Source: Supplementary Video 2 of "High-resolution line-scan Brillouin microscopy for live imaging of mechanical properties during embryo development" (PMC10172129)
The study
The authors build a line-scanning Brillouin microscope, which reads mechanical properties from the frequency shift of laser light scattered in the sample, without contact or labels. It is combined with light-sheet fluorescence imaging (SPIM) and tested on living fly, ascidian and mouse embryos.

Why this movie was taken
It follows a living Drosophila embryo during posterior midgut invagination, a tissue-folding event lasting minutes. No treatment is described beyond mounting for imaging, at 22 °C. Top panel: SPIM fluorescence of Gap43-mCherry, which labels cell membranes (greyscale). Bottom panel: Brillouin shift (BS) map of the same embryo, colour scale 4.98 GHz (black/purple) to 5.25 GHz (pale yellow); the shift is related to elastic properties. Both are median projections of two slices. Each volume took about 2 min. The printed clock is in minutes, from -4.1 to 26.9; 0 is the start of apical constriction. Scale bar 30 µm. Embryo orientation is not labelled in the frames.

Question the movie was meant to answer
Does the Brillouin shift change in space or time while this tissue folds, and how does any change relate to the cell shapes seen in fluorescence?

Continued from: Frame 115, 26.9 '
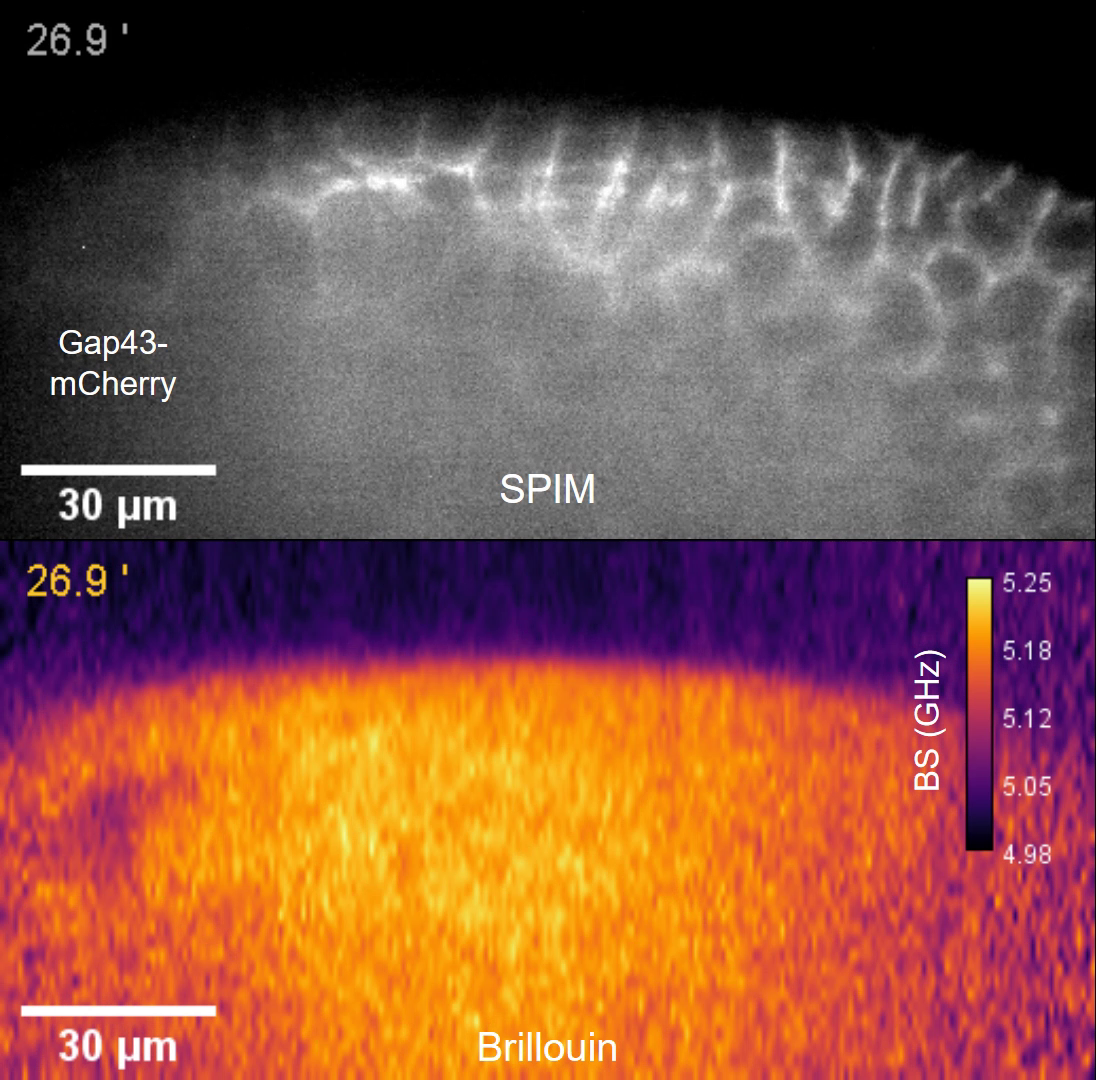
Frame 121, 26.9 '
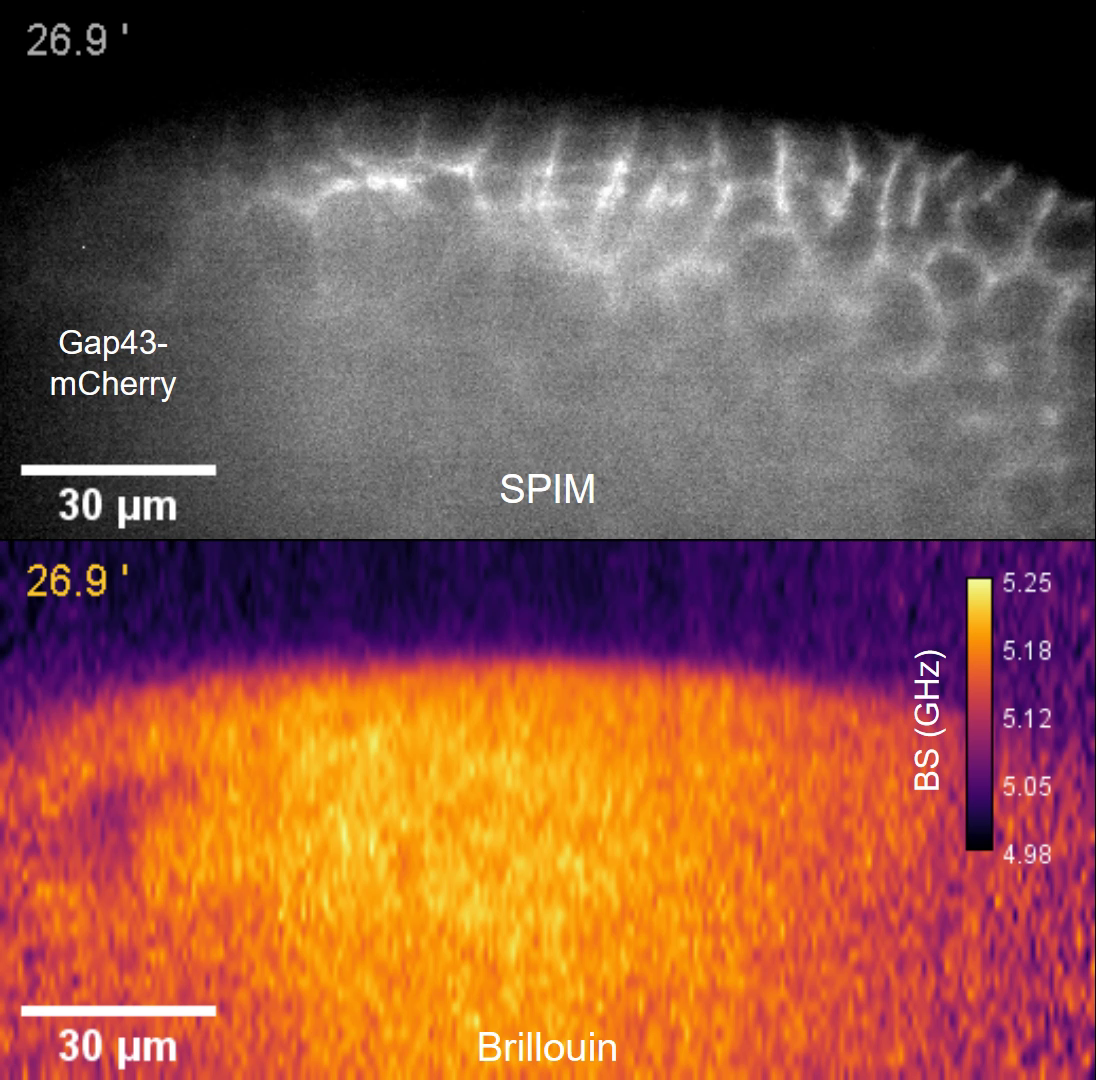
The embryo shows no new change here. The clock still reads 26.9 minutes, and both the Gap43-mCherry outlines and the Brillouin map, including its pixel noise, match the previous frame. This is the last volume held on screen, so it does not show that germband extension has stopped or that the tissue has reached a stable mechanical state.

The last recorded state therefore stands: upright outer cells over rounded inner cells, with a shift near 5.18 GHz in the outer layer and a low-shift pocket close to the edge of view. The slowing I inferred rests on only two intervals, so it remains tentative. A longer recording that followed the same cells would be needed to tell whether their shift truly falls after folding, or whether different cells simply replaced them in the imaged plane.

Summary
The fly embryo's posterior epithelium folds inward while posterior tissue carries the fold forward. From other work, Fog-Rho1 signalling activates apical myosin II in the midgut primordium (PMC7054018). The invaginating midgut pulls on the germband (PMC4636290), and germband extension lets the endoderm internalize fully. Neither myosin nor Fog is labelled here.

At -4.1 minutes the epithelium is smooth, with upright cells. The posterior shoulder flattens by 0, dips by 2.1 and becomes a trough by 4.1. From 6.2 to 12.4 the cleft travels away from the pole at about 8–9 µm/min and becomes shallower and narrower, as cells ahead shear toward it. By 14.5 a flat-floored trough 12–14 µm deep opens, with rounded, probable pole cells on dense Gap43-mCherry, probably constricted midgut apices. From 14.5 to 20.7 the posterior lip rolls forward at 11–14 µm/min, and the trough narrows from 45 to 14 µm while deepening to nearly 40 µm. The fold then leaves view, so its closure is not seen. By 26.9 upright outer cells cover rounded inner cells, probably ectoderm over mesoderm, and the tissue has slowed to about 6 µm/min.

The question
Partly answered. The Brillouin shift changes in both space and time. Epithelial values barely change from -4.1 to 0. A rise begins deep in the posterior tissue at 2.1, as the dip appears, forms a band beside the cleft by 6.2, and peaks near 5.24 GHz in the sheared shoulder and below the trough at 14.5. By 18.6 both places are back to their pre-fold values. The rise thus accompanies folding, and follows the first flattening rather than preceding it.

Its size must be read with care. Even unfolded epithelium grades from 5.20 GHz mid-sheet to 5.15 at either end, and the authors' ventral-furrow movie shows a similar fall toward the flanks. Against the same place before folding, the rise at 14.5 is about 45 MHz below the trough, where cells may simply have replaced yolk, but only about 10 MHz in the shoulder. Stiffening, denser cytoplasm and compaction look alike, and cells are not tracked.

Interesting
1. A low-shift pocket travels about 35–40 µm behind the lip from 20.7, staying about 40 MHz below its neighbours to 26.9. It roughly matches a membrane indentation, so it could be a fluid-filled crevice or hydrated cells. I am fairly sure that it moves with the tissue, but unsure what it is. A fluid-space dye with aligned Brillouin imaging would test this.

2. At 12.4 the high-shift arch lies just inward of the dense apical Gap43-mCherry, within columnar cells. In the ventral furrow, a transient rise sits in the same sub-apical region, beneath the actomyosin, and Colcemid lowers it (PMC12259986). Microtubule-filled cytoplasm may therefore raise the shift here too. Confidence is low to moderate, because panel timing and position affect the map. Microtubule and myosin markers, with Colcemid or Rho-kinase inhibition during this fold, would help.

3. The subepithelial high-shift region shrinks as a low-shift wedge moves ahead of the fold: deep material ahead falls from about 5.17 to 5.12 GHz by 10.3, then recovers to 5.18 by 16.5 as the fold arrives. Invagination may displace yolk of differing composition. Confidence is low, since refraction or signal loss could mimic this. Tracking yolk granules or injected beads during Brillouin imaging would test it.

